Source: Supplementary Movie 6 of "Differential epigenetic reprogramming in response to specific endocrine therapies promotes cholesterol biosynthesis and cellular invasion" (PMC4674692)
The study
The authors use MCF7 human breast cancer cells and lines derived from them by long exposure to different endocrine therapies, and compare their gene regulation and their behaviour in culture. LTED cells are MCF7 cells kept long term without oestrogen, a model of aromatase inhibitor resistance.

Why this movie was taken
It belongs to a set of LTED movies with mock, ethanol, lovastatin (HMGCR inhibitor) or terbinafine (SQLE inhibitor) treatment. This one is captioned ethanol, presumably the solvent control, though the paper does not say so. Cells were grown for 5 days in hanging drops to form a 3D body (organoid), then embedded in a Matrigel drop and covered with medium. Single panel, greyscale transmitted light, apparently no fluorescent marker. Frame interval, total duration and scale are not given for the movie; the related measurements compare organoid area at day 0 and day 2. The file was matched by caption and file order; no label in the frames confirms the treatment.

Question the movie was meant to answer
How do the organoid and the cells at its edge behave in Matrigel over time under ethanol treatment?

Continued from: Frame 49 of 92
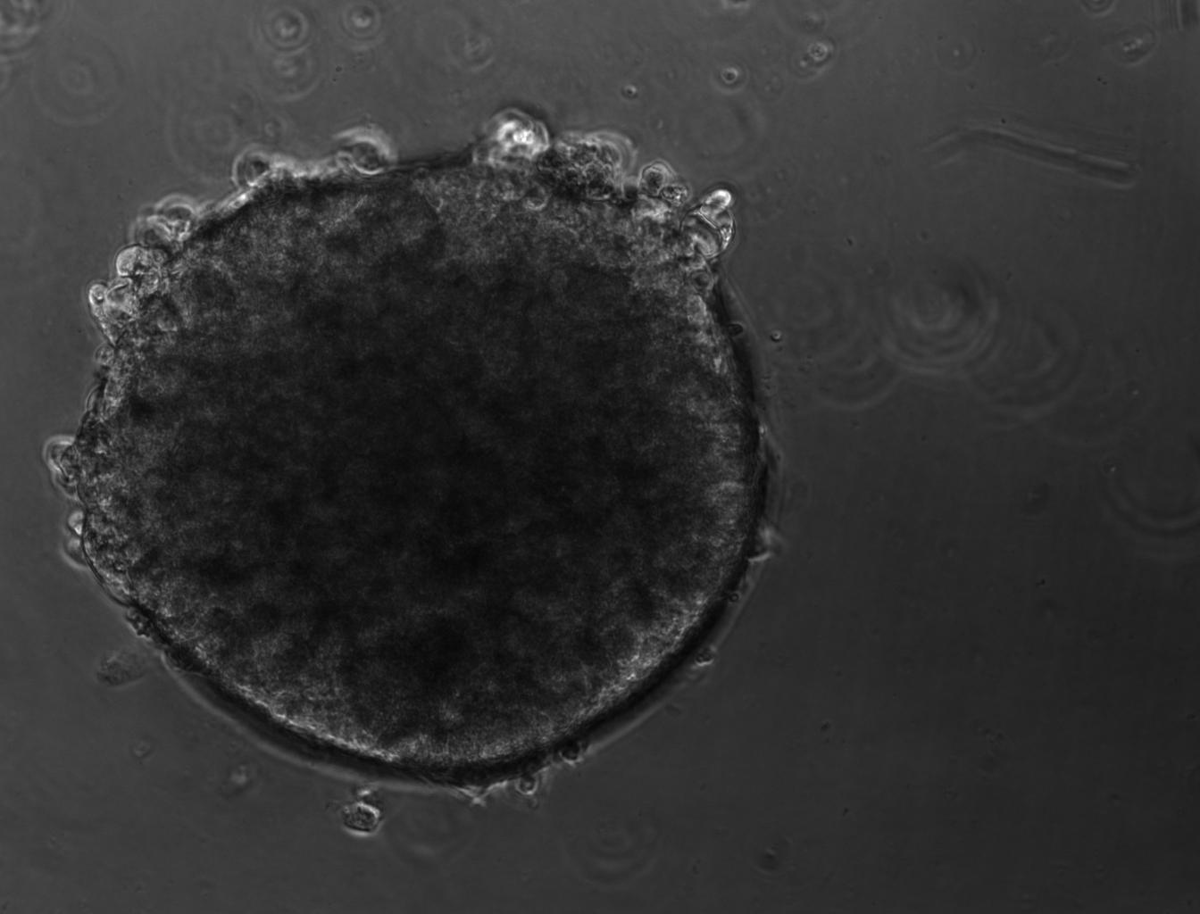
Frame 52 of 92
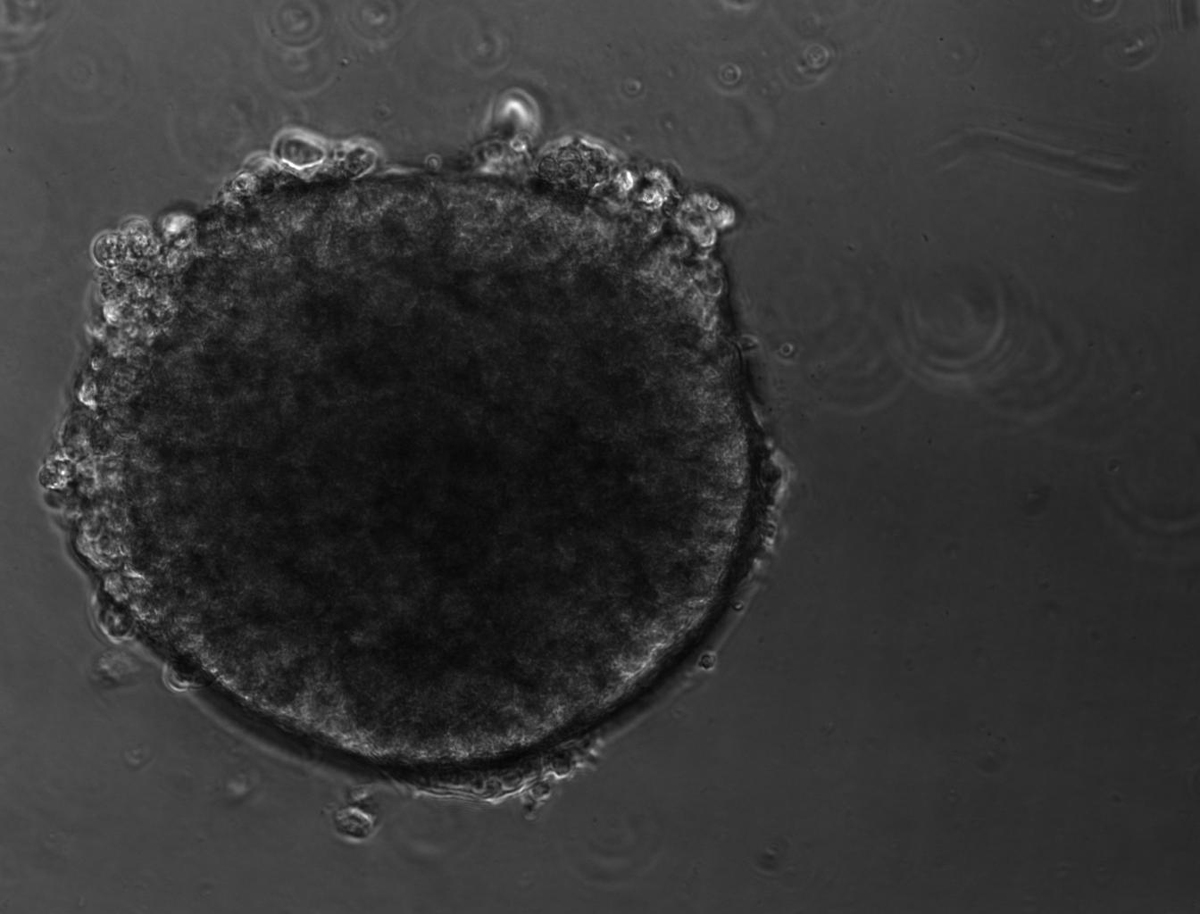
The organoid's edge keeps loosening from a sheet into separate rounded cells, with the body itself almost stationary. On the leading flank, the single row of blebs becomes a grape-like mass several cells deep, packed with small granular spheres. The rim behind it looks grainy too, so cells are probably losing firm contact with neighbours there. Blebbing, shedding and death remain likely, since nothing elongates into the gel; cells dividing in place could add to the mass.

On the shoulder, the compact bright body splits: a smooth, rounded part lifts away from the rim while granular material stays at its base, resembling a bleb or extruding cell. Nearby, another body changes from round to angular within a clear envelope. The blunt finger of the neighbouring cluster shortens into a rounded clump, which favours a transient bleb over an invading cell.

The few tiny bumps on the opposite and lower rims multiply into a thin fringe, so loosening may be spreading around the surface, although a slight focal change affects their sharpness.

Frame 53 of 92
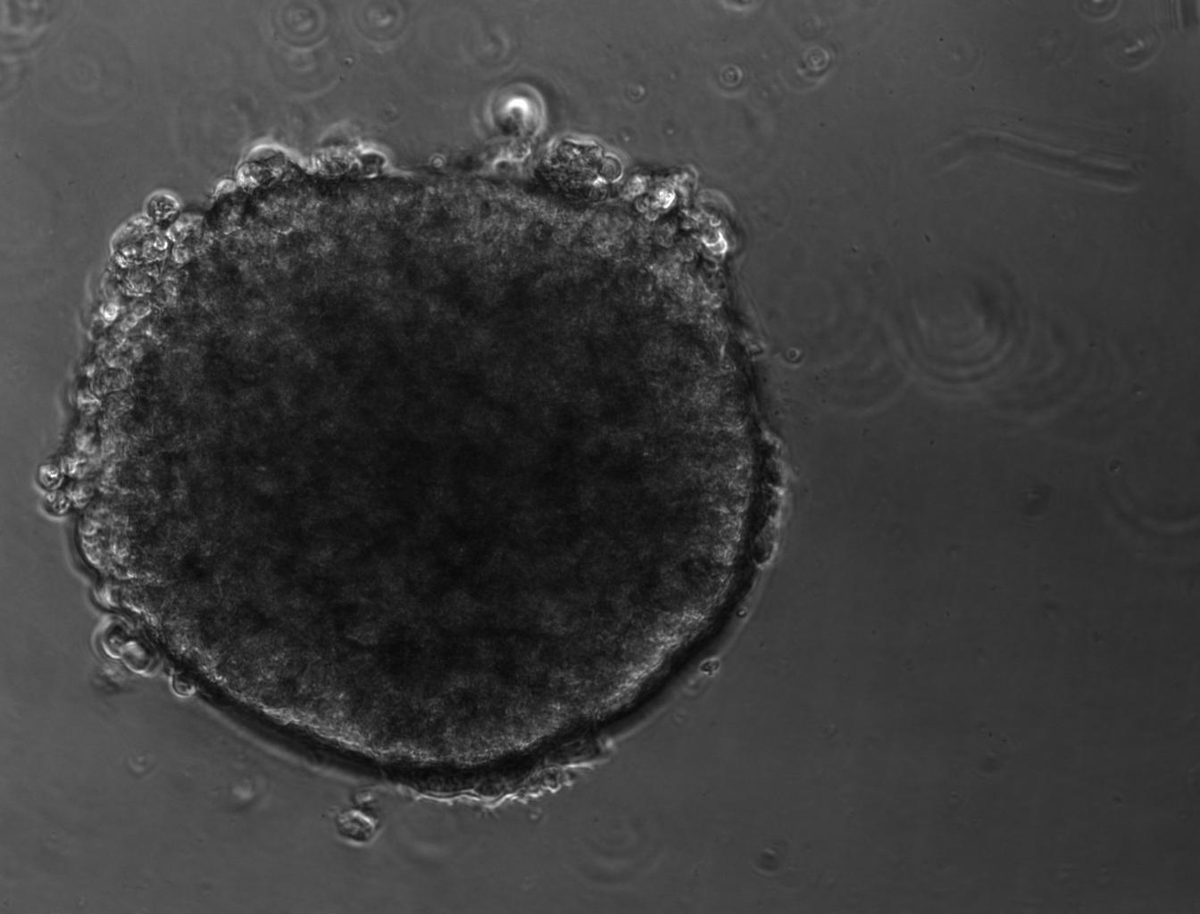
The edge cells are remodelling faster than the movie samples them: within one frame many surface bodies change shape while the organoid's main body barely moves and the far fibre holds still. On the leading flank, one rounded, granular cell now stands clear of the grape-like mass. Lower down, two places that each held one lump now show two or three small spheres. Division, fragmentation into blebs and cells sliding into view would all fit.

On the shoulder, the lifted part becomes a nearly complete sphere above its granular base, fitting an extruding cell or long-lived bleb that still seems tethered. The angular body loses its clear envelope and is replaced by a low, granular dome, perhaps as its membrane collapsed, while a new clear bleb swells from the large granular cluster. The neighbouring clump draws closer to the rim, showing that these outward excursions can reverse.

The bumpy fringe persists on the opposite and lower rims, supporting spreading looseness over a focus effect. Nothing elongates into Matrigel.

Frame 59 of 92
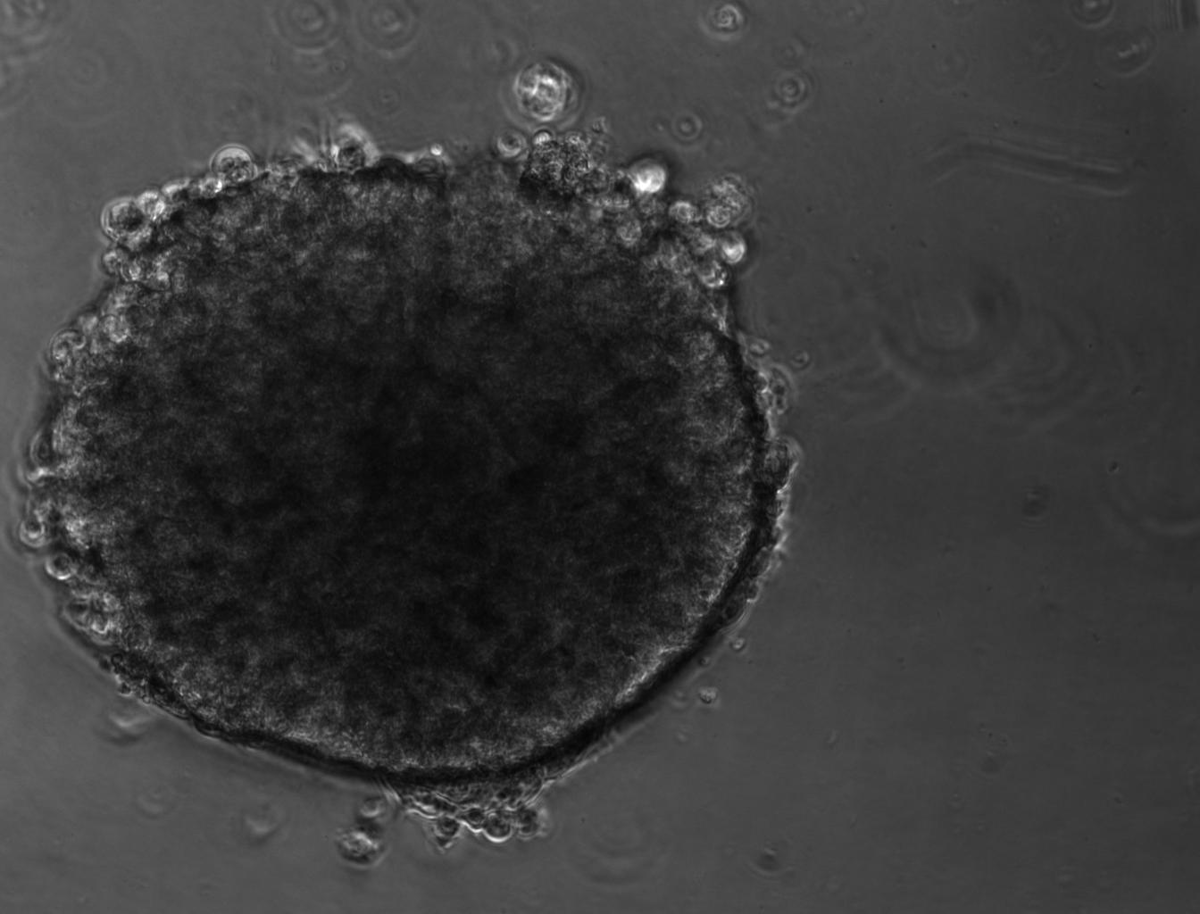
Edge loosening is now overtaking the formerly smooth lower rim. There, the bumpy fringe grows outward frame by frame into a clump of rounded, cell-sized bodies several layers deep, too large a change for focus alone. Beads on the shoulder also separate into distinct spheres farther out, and bumps lengthen along the opposite rim. Edge cells are probably losing adhesion while remaining loosely attached, although division, blebbing and death could all contribute.

The lifted sphere moves farther from the shoulder while nearby gel bodies move inward, so gel drift does not carry it out. Its interior becomes coarsely lobed, favouring an extruded, fragmenting cell or small cell group over a simple bleb.

Not every outgrowth lasts: a rounded pair on the lower leading flank vanishes early, leaving a granular rim, perhaps through collapse or reabsorption. The leading flank moves outward while the opposite rim stays put, widening the organoid by a few percent, possibly through loosening or flattening. Gel bodies below move away, so traction alone cannot explain their motion. No invading strands appear.

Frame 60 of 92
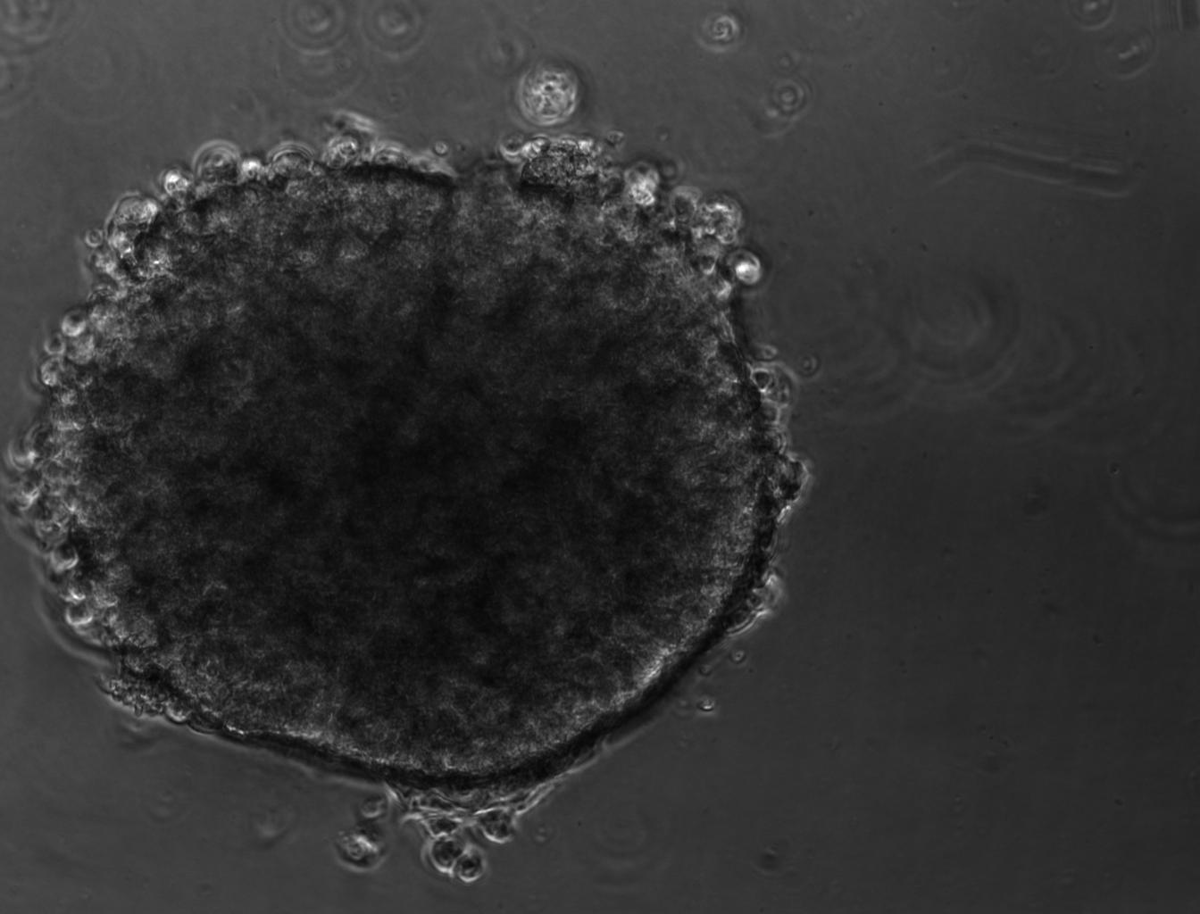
Individual edge cells now stand out as the lower clump loosens, rather than the edge simply thickening. On the lower rim, the compact clump opens up: its small beads thin out, and a few larger round cells become distinct, two of them paired and farther from the body. The neighbouring rounded body stays put, so gel drift does not explain this. These cells are probably loosening their contacts and pushing outward, perhaps by blebbing. The pair could also be a recent division or a cell fragmenting.

The opposite rim joins in unevenly: one bump becomes an angular knob, and a fresh cluster swells from the low fringe below it. On the lower leading flank, the granular rim left by the vanished pair now bulges, so that loss did not stop local outgrowth.

The sphere above the shoulder gains little distance from the rim, suggesting its detachment has slowed. The main body barely changes, and none of the loosened cells elongates into a strand.

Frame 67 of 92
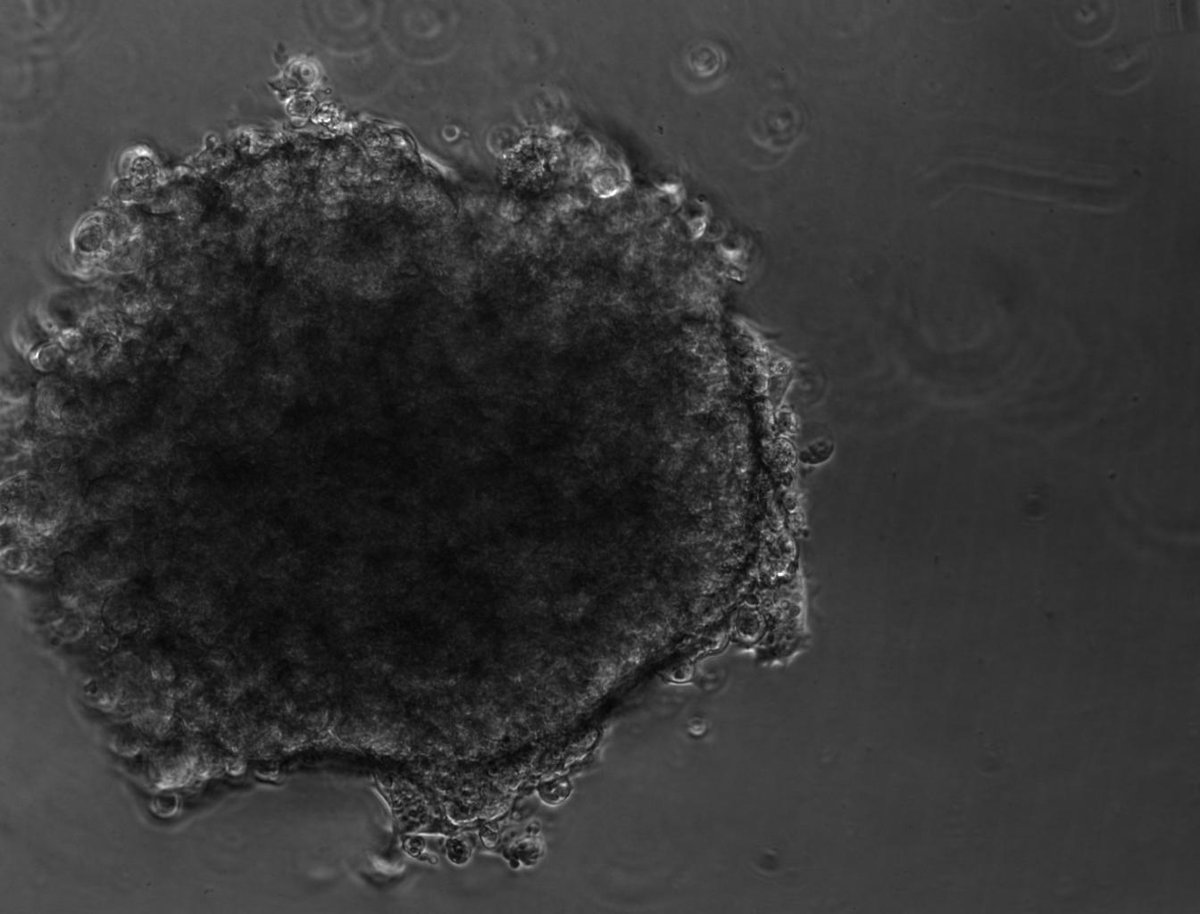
The organoid's edge shifts from loose rounded cells to cohesive, multicellular projections, so the body loses its roundness. On the lower rim one rounded cell first stands well clear of the clump, then lies closer again and is no longer distinct. The clump draws together into a broad wedge with straight sides. A second corner bulges at the lower leading flank, leaving a concave border between them. On the opposite rim, the low fringe thickens into a layered band whose corner becomes a sharp point, then blunts. Beside the shoulder, a thin flap lifts into a point, followed by a rounded cell and then a small beaded cluster at its tip.

These shapes suggest live cells gripping Matrigel, probably by integrins, and pulling against actomyosin tension in the rim. Gel bodies on both sides of the upper border converge on it by 2-5% of a diameter while one more distant body moves under 1%, favouring traction over drift. Death and blebbing may continue alongside.

The sphere above the shoulder hangs just off the granular mass, then vanishes within one frame, leaving a smaller bright cell on the mass; it may have burst, been reabsorbed or left focus. Part of the leading flank lies beyond the field, so the roughly 8% rise in visible area is a minimum.

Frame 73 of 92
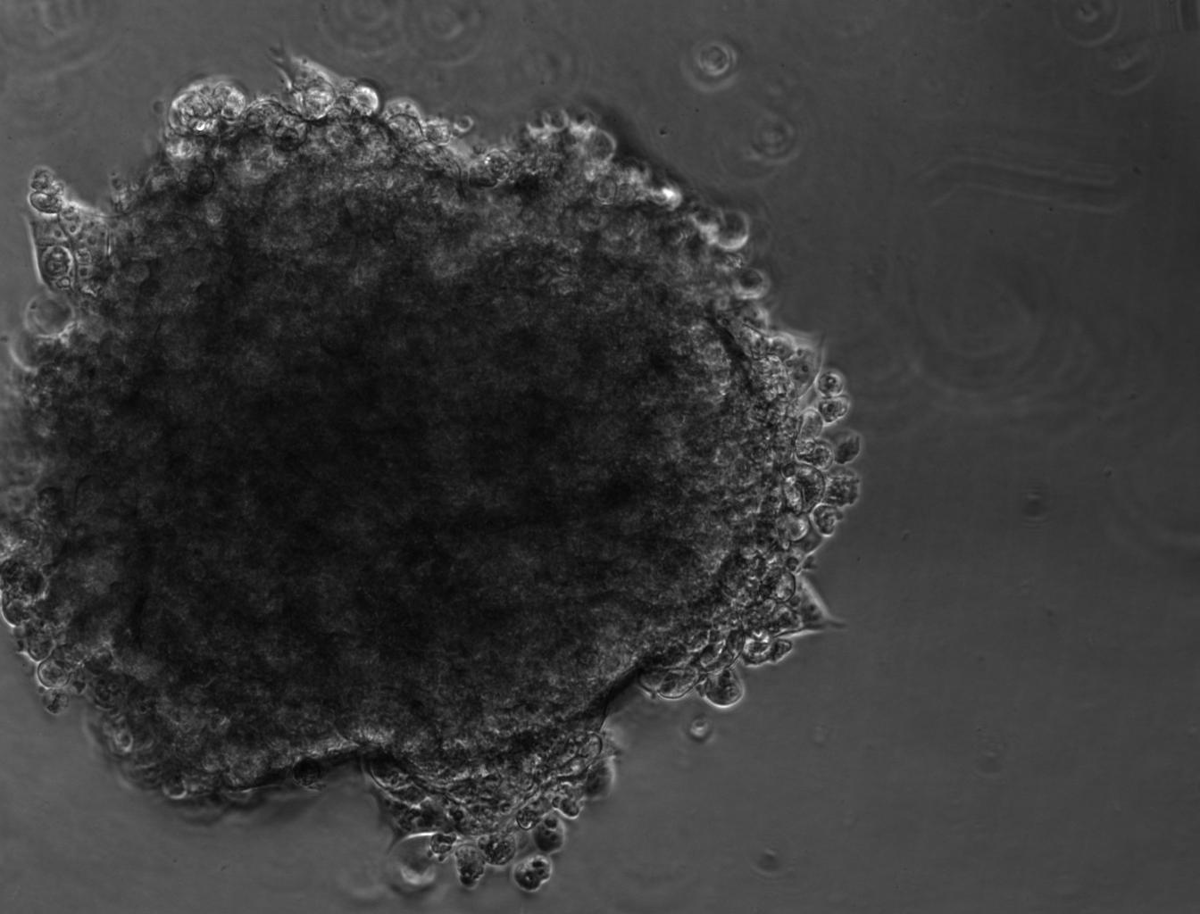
The organoid's edge cells are spreading and advancing while still attached to one another. On the upper leading flank, a large rounded body gives way abruptly to a thin, straight-edged flap containing distinct cell outlines. A bright rounded pair juts from its tip, then settles against it, perhaps daughter cells or rounded neighbours regaining contact. The flap persists, which favours living cells gripping Matrigel over a fluid blister.

On the opposite rim, the compact band opens into a row of rounded cells and moves outward, carrying a formerly isolated body with it. The far fibre and a nearby gel body barely move, so drift does not explain this advance; crowding, division or migration could. Its blunted corner sharpens again into a spike, which now lasts several frames, probably an actin-based protrusion under tension.

The lower wedge holds, but the lower leading corner flattens and the beaded projection near the shoulder shortens into clustered cells beside fine spikes. Attachment therefore remains reversible, and no long strand invades.

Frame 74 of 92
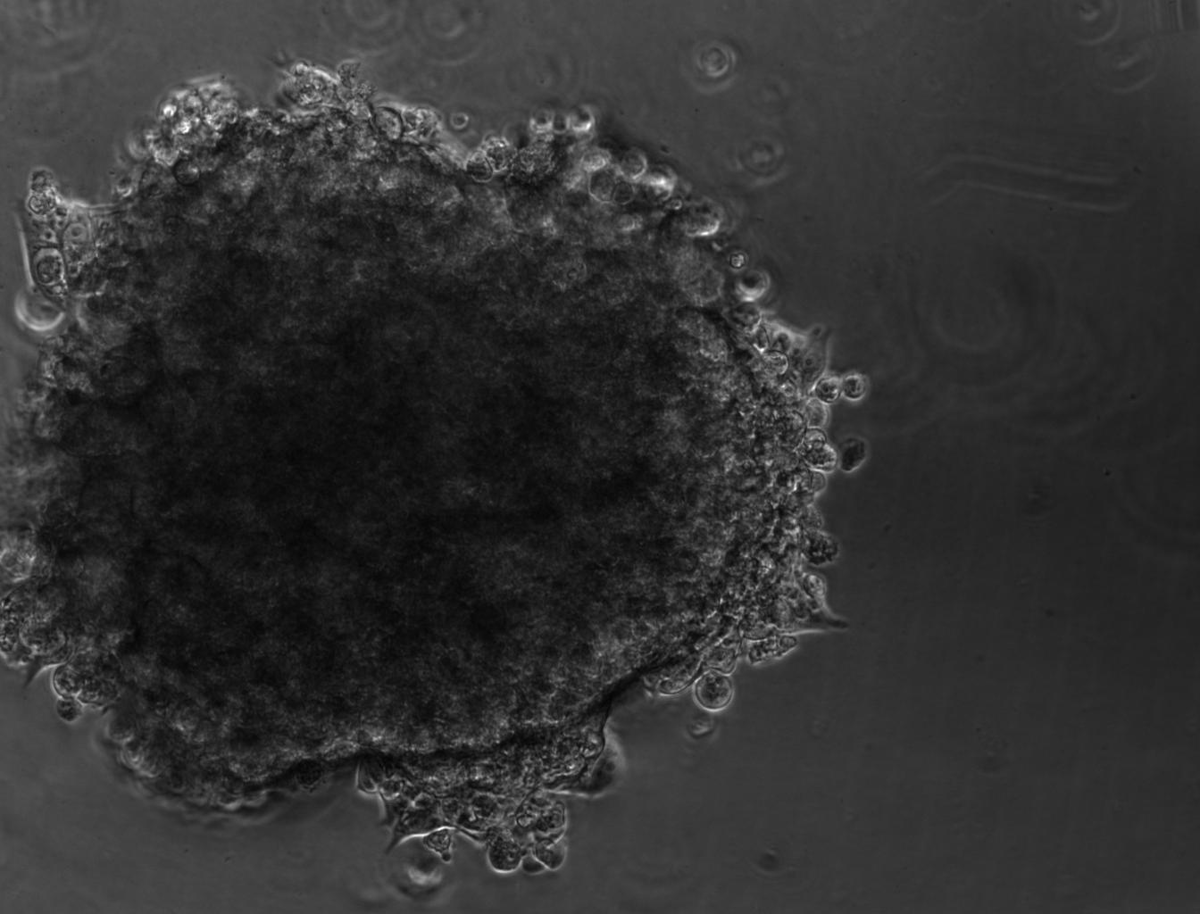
The edge cells keep exchanging positions and shapes within a single frame, while the main body and far fibre hold nearly still. On the lower wedge, cells that hung out as separate rounded bodies draw into a tighter lobe, and the wedge's far side sharpens into pointed corners joined by inward-curving borders. That shape fits cells anchored to Matrigel at the points, probably by integrins, with actomyosin tension pulling the edge between them.

The opposite rim keeps its spike, now with a rounded cell at its base, so this attachment has held for several frames. Above it, the rim becomes more ragged: two round cells end up side by side with one farther out, a dark granular body stands clear, and some neighbours no longer protrude. Shedding, death and cells moving out of focus all remain possible. Just below the spike, one cell stands out as a smooth sphere, perhaps entering division, though a bleb could look the same.

The upper leading flap persists, its outer edge straight and taut, but the forked spike near the shoulder has shrunk to a faint stub, so gripping remains selective and reversible.

